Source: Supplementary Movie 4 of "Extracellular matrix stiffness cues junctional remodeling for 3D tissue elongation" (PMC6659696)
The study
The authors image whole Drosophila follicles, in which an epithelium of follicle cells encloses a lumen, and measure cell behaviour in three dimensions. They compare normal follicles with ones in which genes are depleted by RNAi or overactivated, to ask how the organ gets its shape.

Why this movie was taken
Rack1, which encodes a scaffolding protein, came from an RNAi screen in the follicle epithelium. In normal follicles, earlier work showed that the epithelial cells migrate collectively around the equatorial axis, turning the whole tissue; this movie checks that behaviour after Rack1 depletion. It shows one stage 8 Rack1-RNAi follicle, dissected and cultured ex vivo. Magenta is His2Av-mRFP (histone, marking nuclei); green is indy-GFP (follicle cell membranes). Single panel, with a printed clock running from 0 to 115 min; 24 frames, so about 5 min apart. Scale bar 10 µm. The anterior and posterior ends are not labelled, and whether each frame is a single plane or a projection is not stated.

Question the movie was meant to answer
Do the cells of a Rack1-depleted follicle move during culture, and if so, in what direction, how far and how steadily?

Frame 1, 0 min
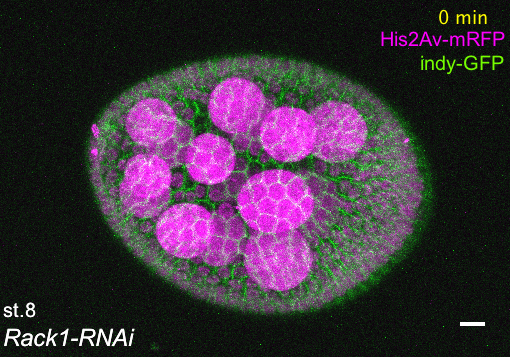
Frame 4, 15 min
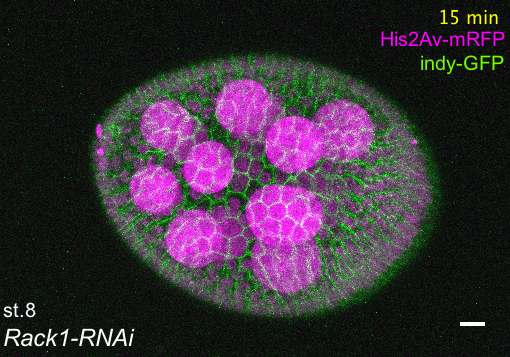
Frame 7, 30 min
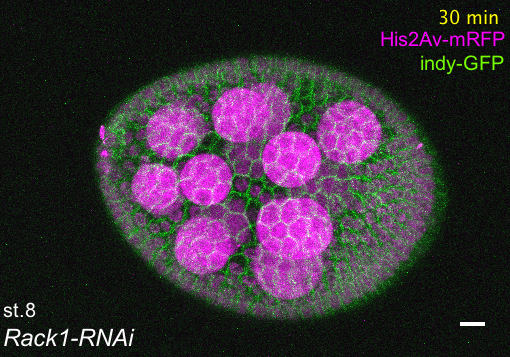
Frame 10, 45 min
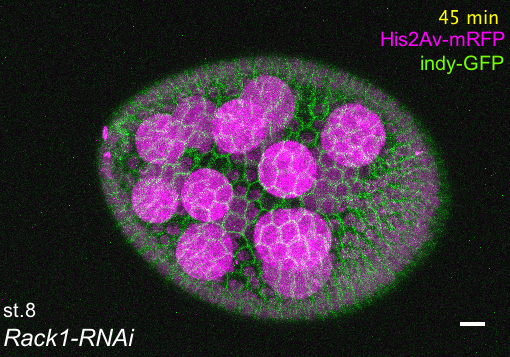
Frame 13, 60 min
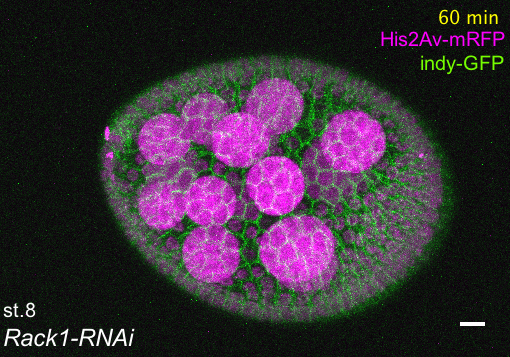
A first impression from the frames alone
A lopsided outline stays fixed while the cells turn through it. Seen: the presumed anterior tip sits roughly 17-18 µm to the trailing side of the midline between the lateral edges, at both the start and the end. The epithelium meanwhile covers about 55 µm, near one-sixth of a turn. A bent body turning rigidly by about 60 degrees should show a clearly changed bend in projection. Inference: cells and germline flow through a shape held by something that does not turn, most simply a stationary basement membrane, or else the mount or dish. This supports crawling over passive turning of the whole organ, a distinction the notes left open. If the matrix holds the asymmetry, rotation is not rounding it into a symmetric form on this time scale.

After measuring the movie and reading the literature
Lopsided look is mostly a tilted egg chamber
In this one egg chamber the tip looks 18 µm off-centre mainly because the organ lies about 13-15 degrees oblique in the picture; measured against the axis its cells turn around only a small asymmetry is left, which is a weak test of what holds the shape, although two tip nuclei that stay put agree with the known picture of cells crawling inside a still outer membrane.

Untested first: no matrix or stalk marker, no freed follicle, no control RNAi and only one follicle, so what holds the shape is not established here.

A stage 8 Drosophila follicle turns because its epithelial cells crawl around its long axis. The first reader saw the tip 17-18 µm off the midline at both ends of the movie, called the body bent, and argued that an unchanging bend during a one-sixth turn means something outside the cells holds the shape.

The number is right in 24 of 24 frames (17.4-18.3 µm), the long axis stays within 0.57 deg, and cells cover 57 µm at 0.50 µm/min. But the midline was the image horizontal, and the follicle lies obliquely. Once drift is removed, cells move obliquely in 23 of 23 steps. The turning axis is tilted 14.9 deg (centroid drift) or 12.9 deg (tip-nuclei drift). Tilt of 13-14.5 deg alone gives a 16-17.8 µm offset, and the tip nuclei pair lies on average 0.2-1.6 µm from that axis. Without drift removal the tilt would be only 4.3 deg.

The body is not perfectly symmetric. The sharpest point of the outline stays 3.8-5.7 µm off the turning axis, the shape axis differs from it by 3-5 deg, and 1.3-1.6 µm rms of midline asymmetry remains. This residue is a weak test. A 62 deg turn of an in-plane bend is excluded (0.32-0.38 µm residual against 0.19-0.20 static), but a bend with hidden depth is not (0.14-0.15), although slow linear change with equal parameters fits slightly better (0.13).

Crawling inside a non-rotating matrix is probably correct, mainly from prior work. Here, 2 of 2 tracked flat tip nuclei move 0.1-0.4 µm across the axis. Their separation rises 4% mid-movie (CI -1 to 9%), against 17% for a depth-tuned 62 deg turn; turns of 20-40 deg are not excluded. One posterior spot, tracked as a positive control, moves 13 µm, best fitted by 45-50 deg. Calling the still nuclei stalk cells outside the membrane is inference.

The source paper reports normal speed and trajectory. Rotation relative to the basement membrane is established, and the stalk has served as a landmark with the same histone marker. The three other movies opened cannot test outline or tip.

Verdict: the reported lopsidedness is mostly a viewing-angle effect; the remaining biology is known.

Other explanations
1. A strongly bent body (17-18 µm) held by fixed matrix while cells flow through it, as the reader wrote: about 3%. Against: most of the offset is tilt.

2. A small true asymmetry (1.3-1.6 µm rms) held by a fixed matrix: about 50%, undecided. For: an in-plane bend turning rigidly is excluded, and linear slow change fits best. Against: a depth-tuned rigid turn is not excluded.

3. Passive turning of the whole organ: about 7%. For: depth-tuned outline fit; tip nuclei lie only 4-5 µm from the axis and tolerate turns up to about 40 deg. Against: a full 62 deg is disfavoured by nuclei separation; the speed matches the paper's Rack1 values; rotation relative to the membrane is established.

4. Dish or mount holds the shape: not separable; mounting for this movie is not stated in the passages read.

5. Segmentation or frame artefact: unlikely; long-axis sd 0.17 deg, no repeated frames.

Rivals 1-2 concern shape and are not exclusive of the tilt explanation.

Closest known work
- Nearest: PMC11829772 (opened): the egg chamber 'rotates relative to its own basement membrane', measured by Collagen IV trails. Same principle, directly tested; fat2 rather than Rack1.
- PMC5720821 (opened): epithelium and germline 'all rotate along the surrounding rigid extracellular matrix'. The reader's conclusion, already stated.
- PMC5507772 (opened): His2Av-mRFP movies use the interfollicular stalk as a landmark during rotation; polar cells set the rotation axis. Closest to the still tip nuclei and on-axis tip; laminin genotype, posterior end.
- PMC7961075 (opened): review of rotation and molecular corset.
- PMC6659696 (source, opened): Rack1-RNAi rotation normal.
- PMC4241503 and PMC3601364: tried, not in the open collection. Haigo and Bilder 2011: not found in search, known only as cited.
Left as new: at most, two still nuclei at the anterior tip of one Rack1-depleted follicle.

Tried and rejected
- First versus last frame only: rejected, since a bend turned from about -30 to +30 deg looks equal at both ends; all 24 frames were fitted.
- Motion axis without drift removal: 4.3 deg, steps scatter -10 to +10 deg; not used because the body drifts, but reported.
- My first statement that the outline cannot separate static from rigid: narrowed. A purely in-plane bend is excluded; only a depth-tuned one survives.
- Summed fit of the two tip nuclei over angle: flat below about 45 deg.
- Red-channel template tracking: mixes nurse-cell nuclei with epithelium.
- Other movies: no outline or tip.

